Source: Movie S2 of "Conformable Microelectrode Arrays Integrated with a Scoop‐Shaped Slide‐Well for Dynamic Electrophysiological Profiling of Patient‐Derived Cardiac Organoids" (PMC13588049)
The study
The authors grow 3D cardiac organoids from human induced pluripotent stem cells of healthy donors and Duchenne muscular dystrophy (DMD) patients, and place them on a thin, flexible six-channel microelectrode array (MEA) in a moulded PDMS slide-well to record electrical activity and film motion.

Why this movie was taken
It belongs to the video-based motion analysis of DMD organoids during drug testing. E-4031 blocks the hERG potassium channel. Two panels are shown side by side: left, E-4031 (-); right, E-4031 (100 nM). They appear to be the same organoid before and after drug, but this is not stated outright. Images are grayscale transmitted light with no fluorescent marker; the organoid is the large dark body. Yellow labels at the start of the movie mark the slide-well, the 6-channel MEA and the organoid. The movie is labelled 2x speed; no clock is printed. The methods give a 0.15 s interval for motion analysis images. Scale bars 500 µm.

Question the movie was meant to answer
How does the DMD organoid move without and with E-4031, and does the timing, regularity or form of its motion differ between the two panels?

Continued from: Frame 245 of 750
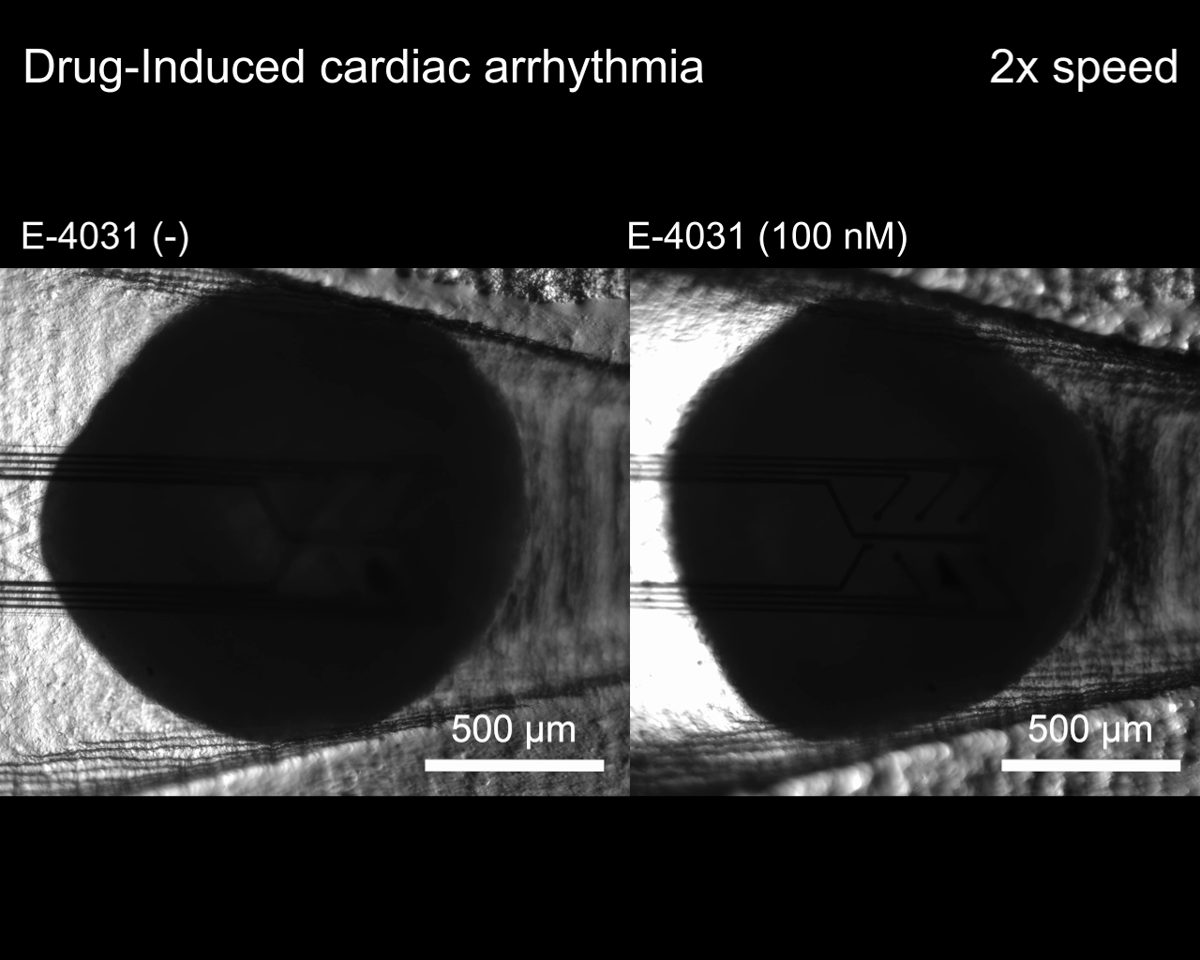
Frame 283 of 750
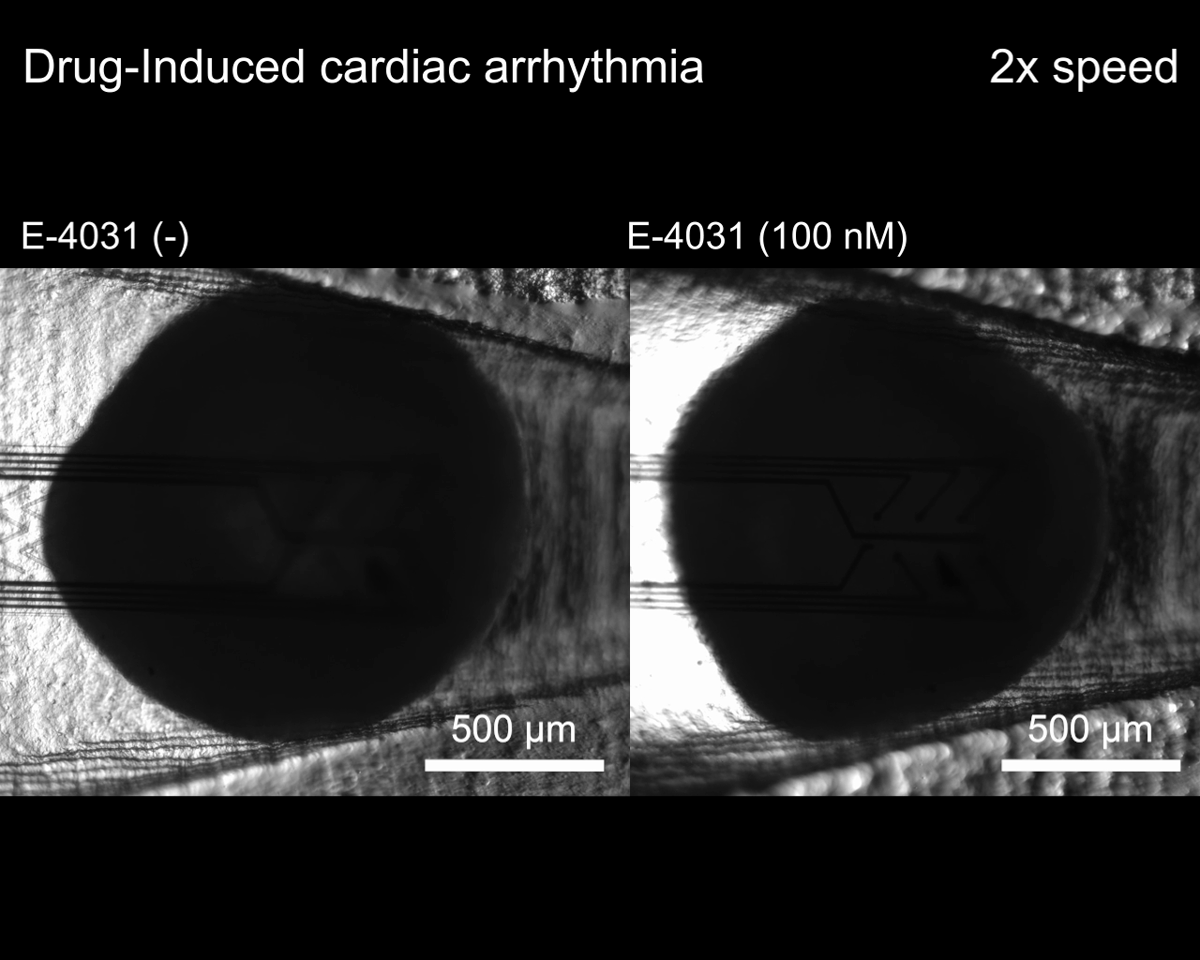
The untreated organoid begins its second beat, after staying at rest until just before the current frame. Its lead-side margin has drawn in by roughly 7 µm and the film beyond the far end is darkening in bands as the tissue's pull starts to bend or tilt it. Well and leads stay put. A new action potential is probably spreading and calcium rising, though a weaker beat is possible until the peak is seen. This onset comes about 218 frames after the first, so pacing is slow, and one interval cannot show regularity.

The drug-exposed organoid completes one release, contracts again from about frame 256, and is almost fully released by the end. Its margin again moves in by about 13 µm. Between the two untreated onsets it has started seven contractions, so its rate is roughly six to seven times higher and each movement is smaller. This is the opposite of simple slowing under IKr block. Fast pacing may also limit its force, since human iPSC-cardiomyocytes have been reported to contract less at higher rates [PMC7511828].

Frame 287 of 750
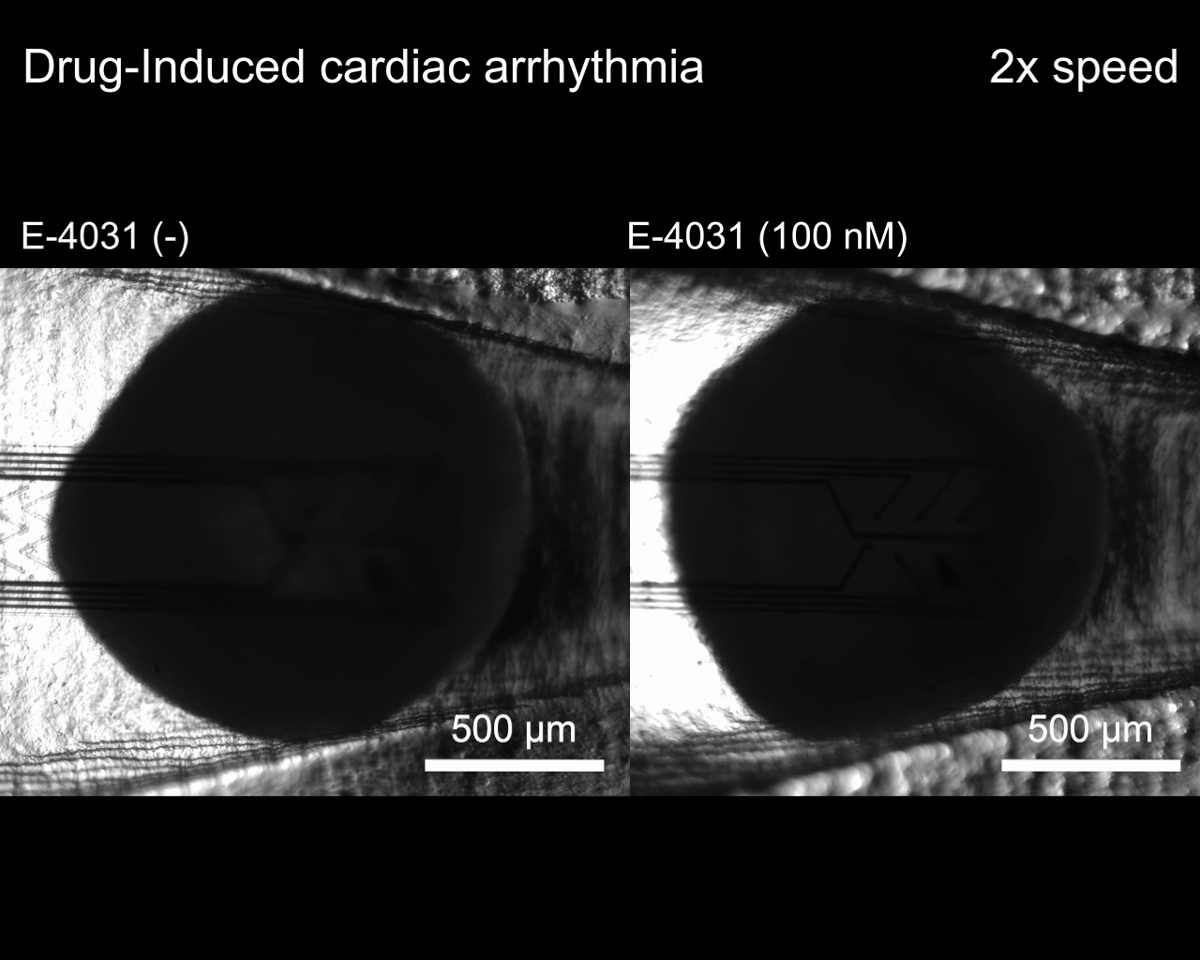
The untreated organoid's second beat develops into a full contraction, so the small displacement in the last note was early shortening rather than a weak beat. Its lead-side margin draws in by a further 20 to 25 µm, for a total of about 30 µm, with more than half of the new movement in the first frame. That fits calcium rising quickly through the coupled cardiomyocytes, with shortening slowing as it nears its peak against the load of film and tissue. The film beyond the far end goes from banded to broadly dark, while the far margin itself hardly moves, repeating the first beat's pattern. Similar size and form suggest that a similar activation recruits the tissue each time, despite the long wait.

The drug-exposed organoid is at the end of a relaxation. The film beyond its far end lightens slightly and its margin creeps out by about a micrometre, as the last of the pull from the beat near frame 256 fades.

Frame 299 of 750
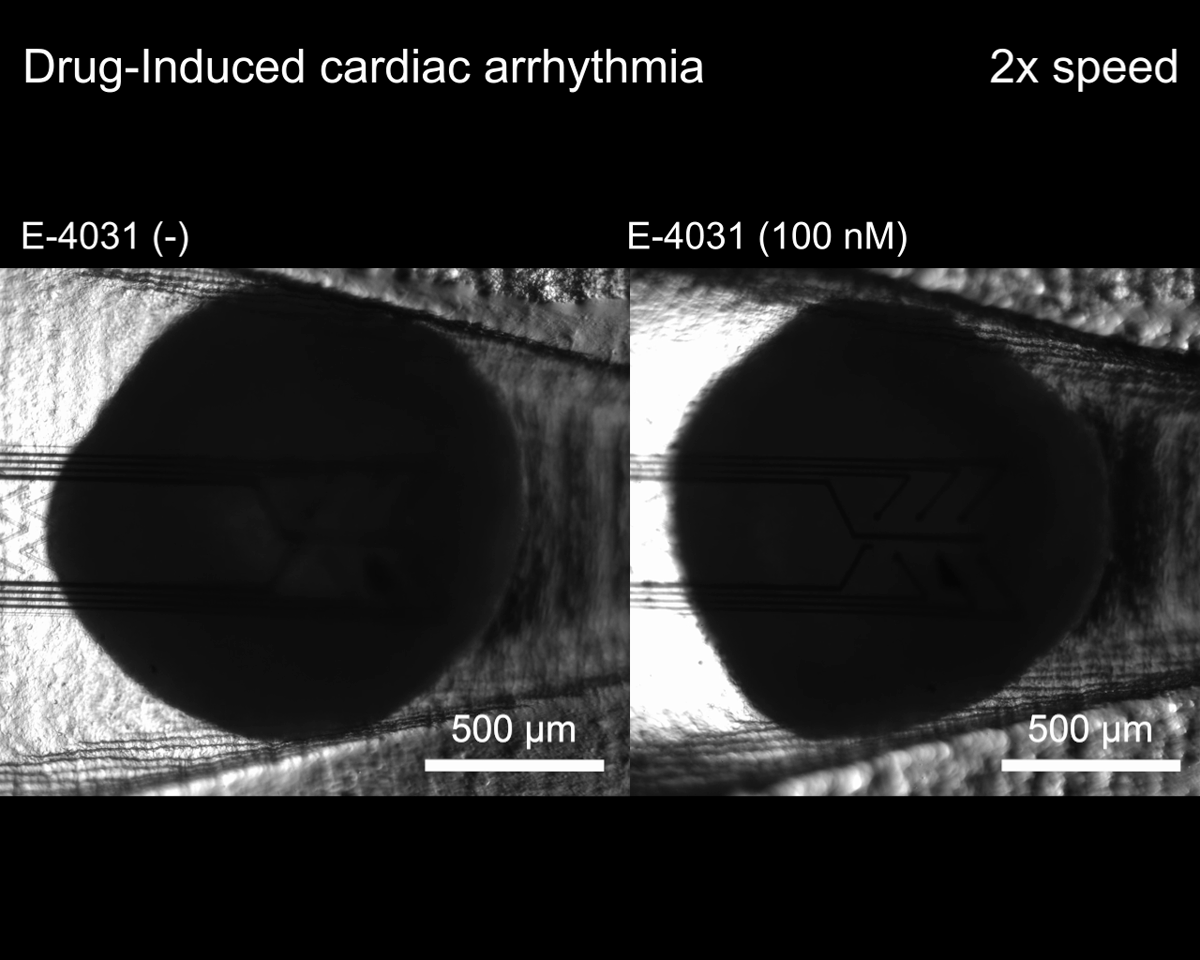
The untreated organoid reaches its second peak, holds and begins to relax. Its lead-side margin draws in to about 35 µm by frames 289 to 291, stays there to about 295, then moves back out by nearly 20 µm as the film beyond the far end lightens into bands. Relaxation is not yet complete. At half its depth this contraction has lasted about 15 frames, against about 12 for the first, so the action potential or calcium transient may have been slightly longer this time.

The drug-exposed organoid starts another contraction near frame 290, about 34 frames after the last. Its margin moves in by about 11 µm and the film beyond its far end darkens to its lowest level by the end. The well stays sharp, so this is not a focus change. The tissue had only just finished releasing when it fired again, so it spends roughly half of each cycle contracted and has little time to clear calcium and refill.

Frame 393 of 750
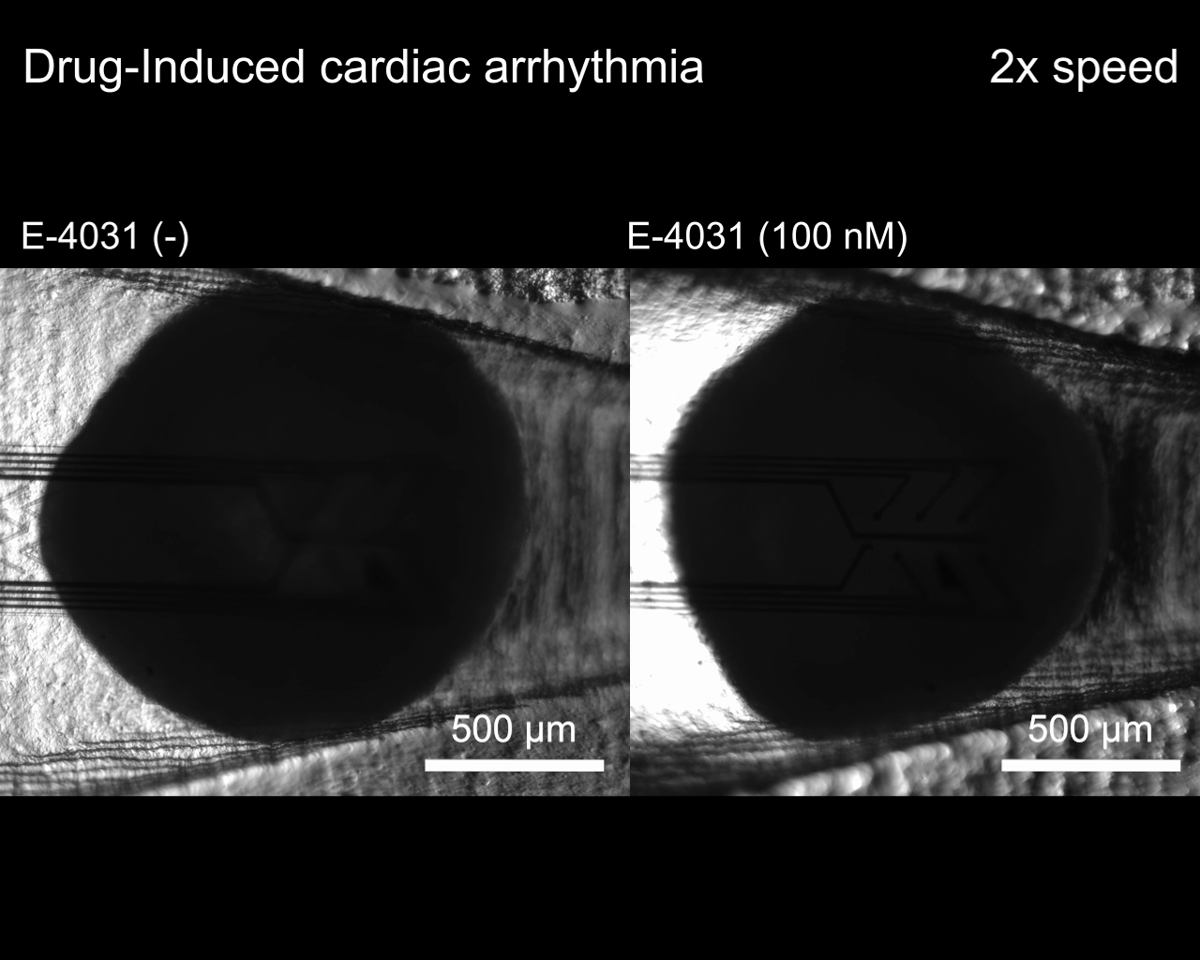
The untreated organoid completes its second relaxation and returns to rest. Its lead-side margin moves out by roughly another 20 µm, almost all early in the interval, and regains its blunt profile as the film beyond the far end lightens. Both beats have ended with quick release and a long quiet period, while calcium is cleared and the next propagated action potential has yet to arise.

The drug-exposed organoid keeps beating. Its first release is uneven: the film lightens abruptly near frame 309, then stalls and darkens very slightly for a few frames before going on. That could be a weak aftercontraction from a late depolarisation, which E-4031 has produced in human iPSC-cardiomyocyte clusters [PMC3396384], but the step is small and may come from the recording. The next contraction starts near frame 327, after about 38 frames, the longest gap so far. Two more follow near 358 and 390, at gaps of 30 to 32, and the last is still developing at the end. The rhythm is fast with modest variation rather than chaotic.

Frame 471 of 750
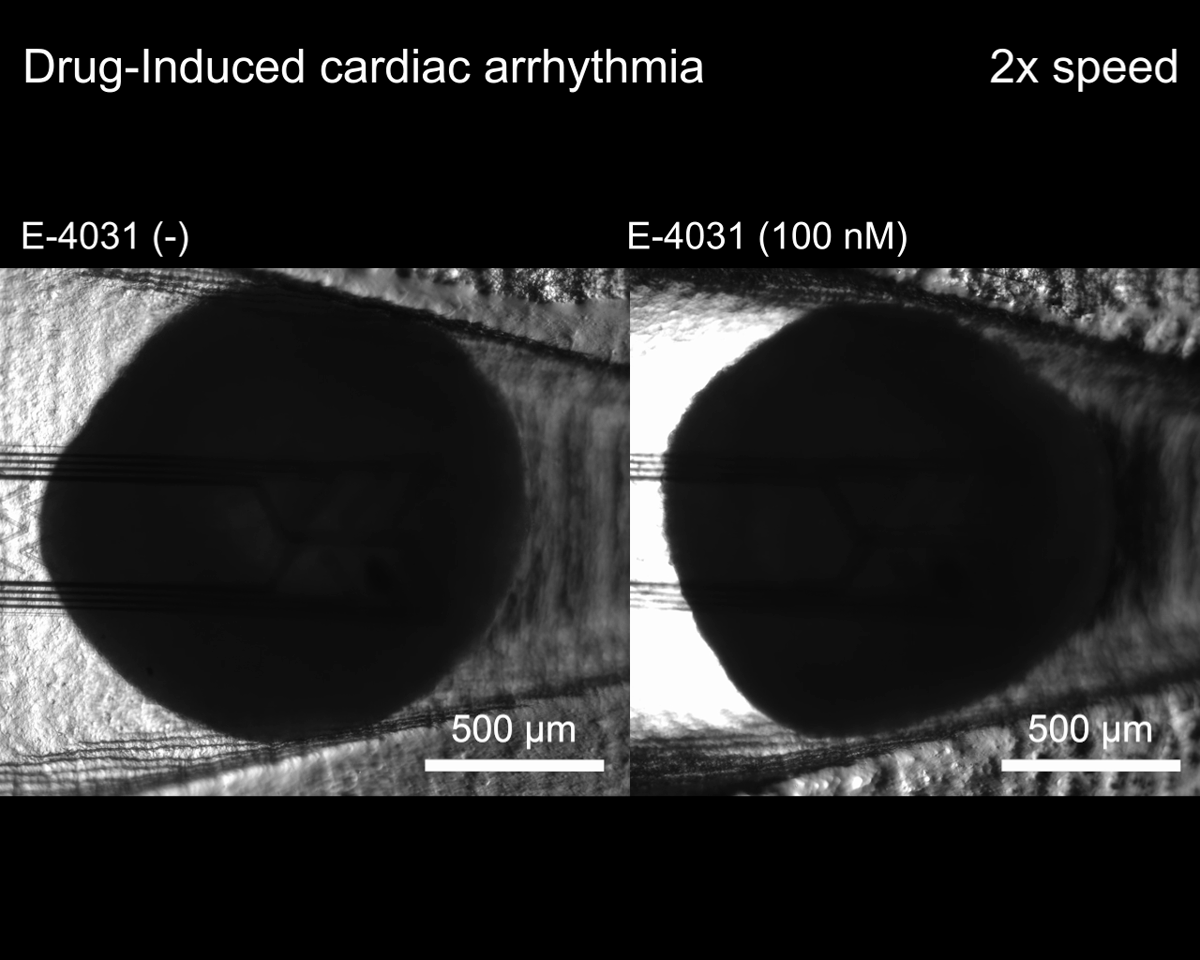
The untreated organoid stays relaxed, with its blunt lead-side margin and the banded film beyond its far end unchanged, so its cardiomyocytes have probably not fired another propagated action potential. About 188 frames have passed since the second beat began, still short of the 218 between the first two onsets.

The drug-exposed organoid completes the beat under way and starts two more, near frames 422 and 451, so gaps are still about 30 to 32 frames. During the first part its margin sharpens and the electrodes blur as the focus moves back from the film to the tissue edge, between about frames 397 and 433. The view also shifts by roughly 12 µm, so margin displacement cannot be trusted there. The film's dark and light phases still show each beat, and once focus settles the margin again draws in by about 12 µm. At the end this contraction is about half released. The rougher, more tapered look returns with the focus, so it does not come from contraction or E-4031.

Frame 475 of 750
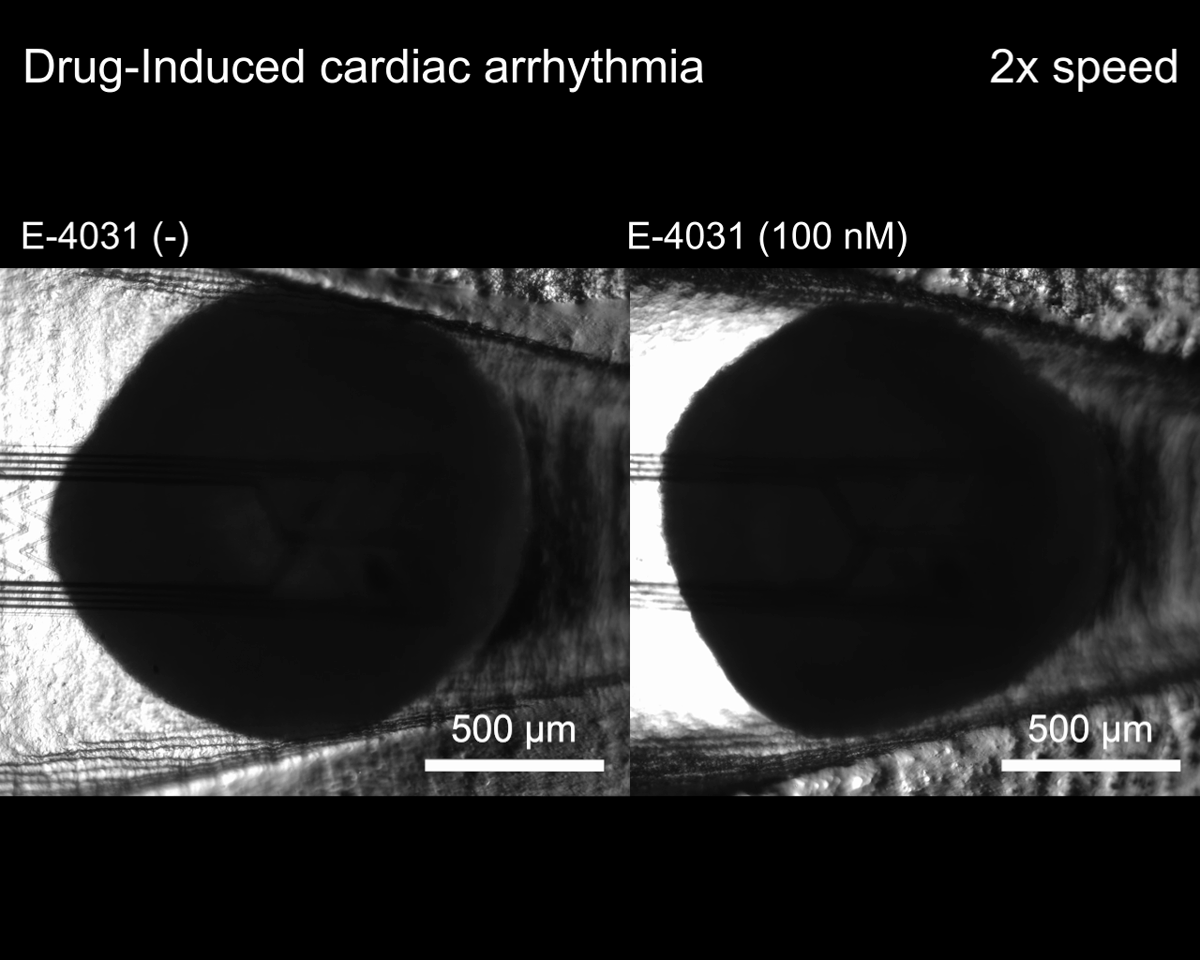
The untreated organoid fires its third beat. Its lead-side margin draws in by about 25 to 30 µm, roughly half of that in the first frame, while the film beyond the far end darkens from banded to nearly uniform and the far margin itself hardly moves. Shortening speed and displacement resemble the earlier beats, so activation and calcium release are probably recruiting the tissue much as before. This onset comes about 190 frames after the second, against 218 for the previous gap: slow pacing with modest variation.

The drug-exposed organoid is relaxing. The film beyond its far end lightens and its lead-side margin moves out by about 5 µm, continuing the release of the contraction that began near frame 451. The two organoids are now in opposite phases, which fits their having been recorded separately and paced independently.

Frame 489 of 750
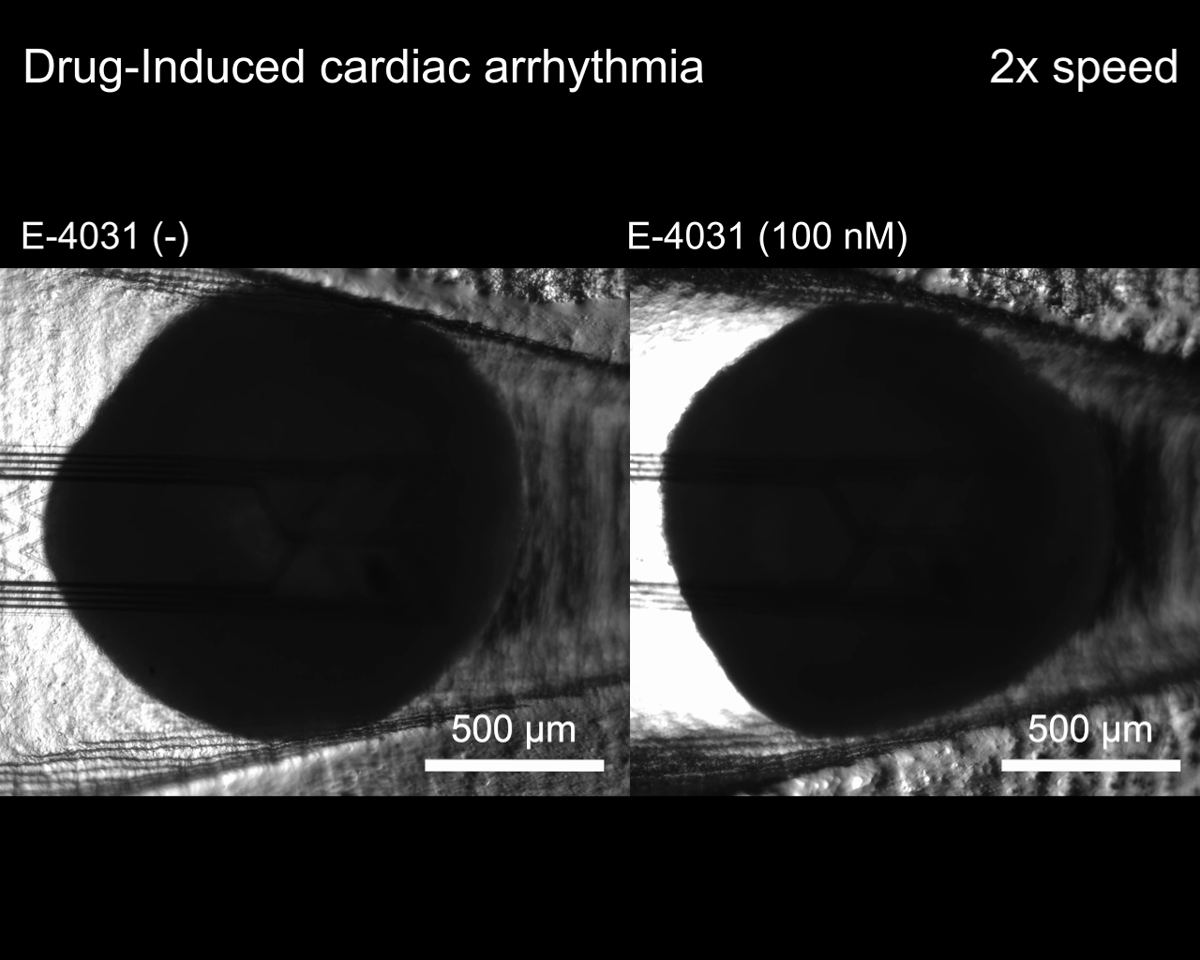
The untreated organoid peaks, briefly holds and then lets go of its third beat. Its lead-side margin draws in a little further, to about 35 µm, then moves back out by about 25 µm from around mid-interval as the film beyond the far end returns from dark to banded. Hold and release resemble the second beat, at about 15 frames at half depth, so repolarisation and calcium removal probably follow a similar course, although the intervals between beats vary somewhat.

The drug-exposed organoid finishes its release and fires again near frame 484, about 33 frames after its last onset. The film beyond its far end is lightest just before this, then darkens as the margin starts inward, about 3 µm so far. This is the same rhythm as before and not an extra pull cutting into a beat: release had essentially finished before the new contraction began.

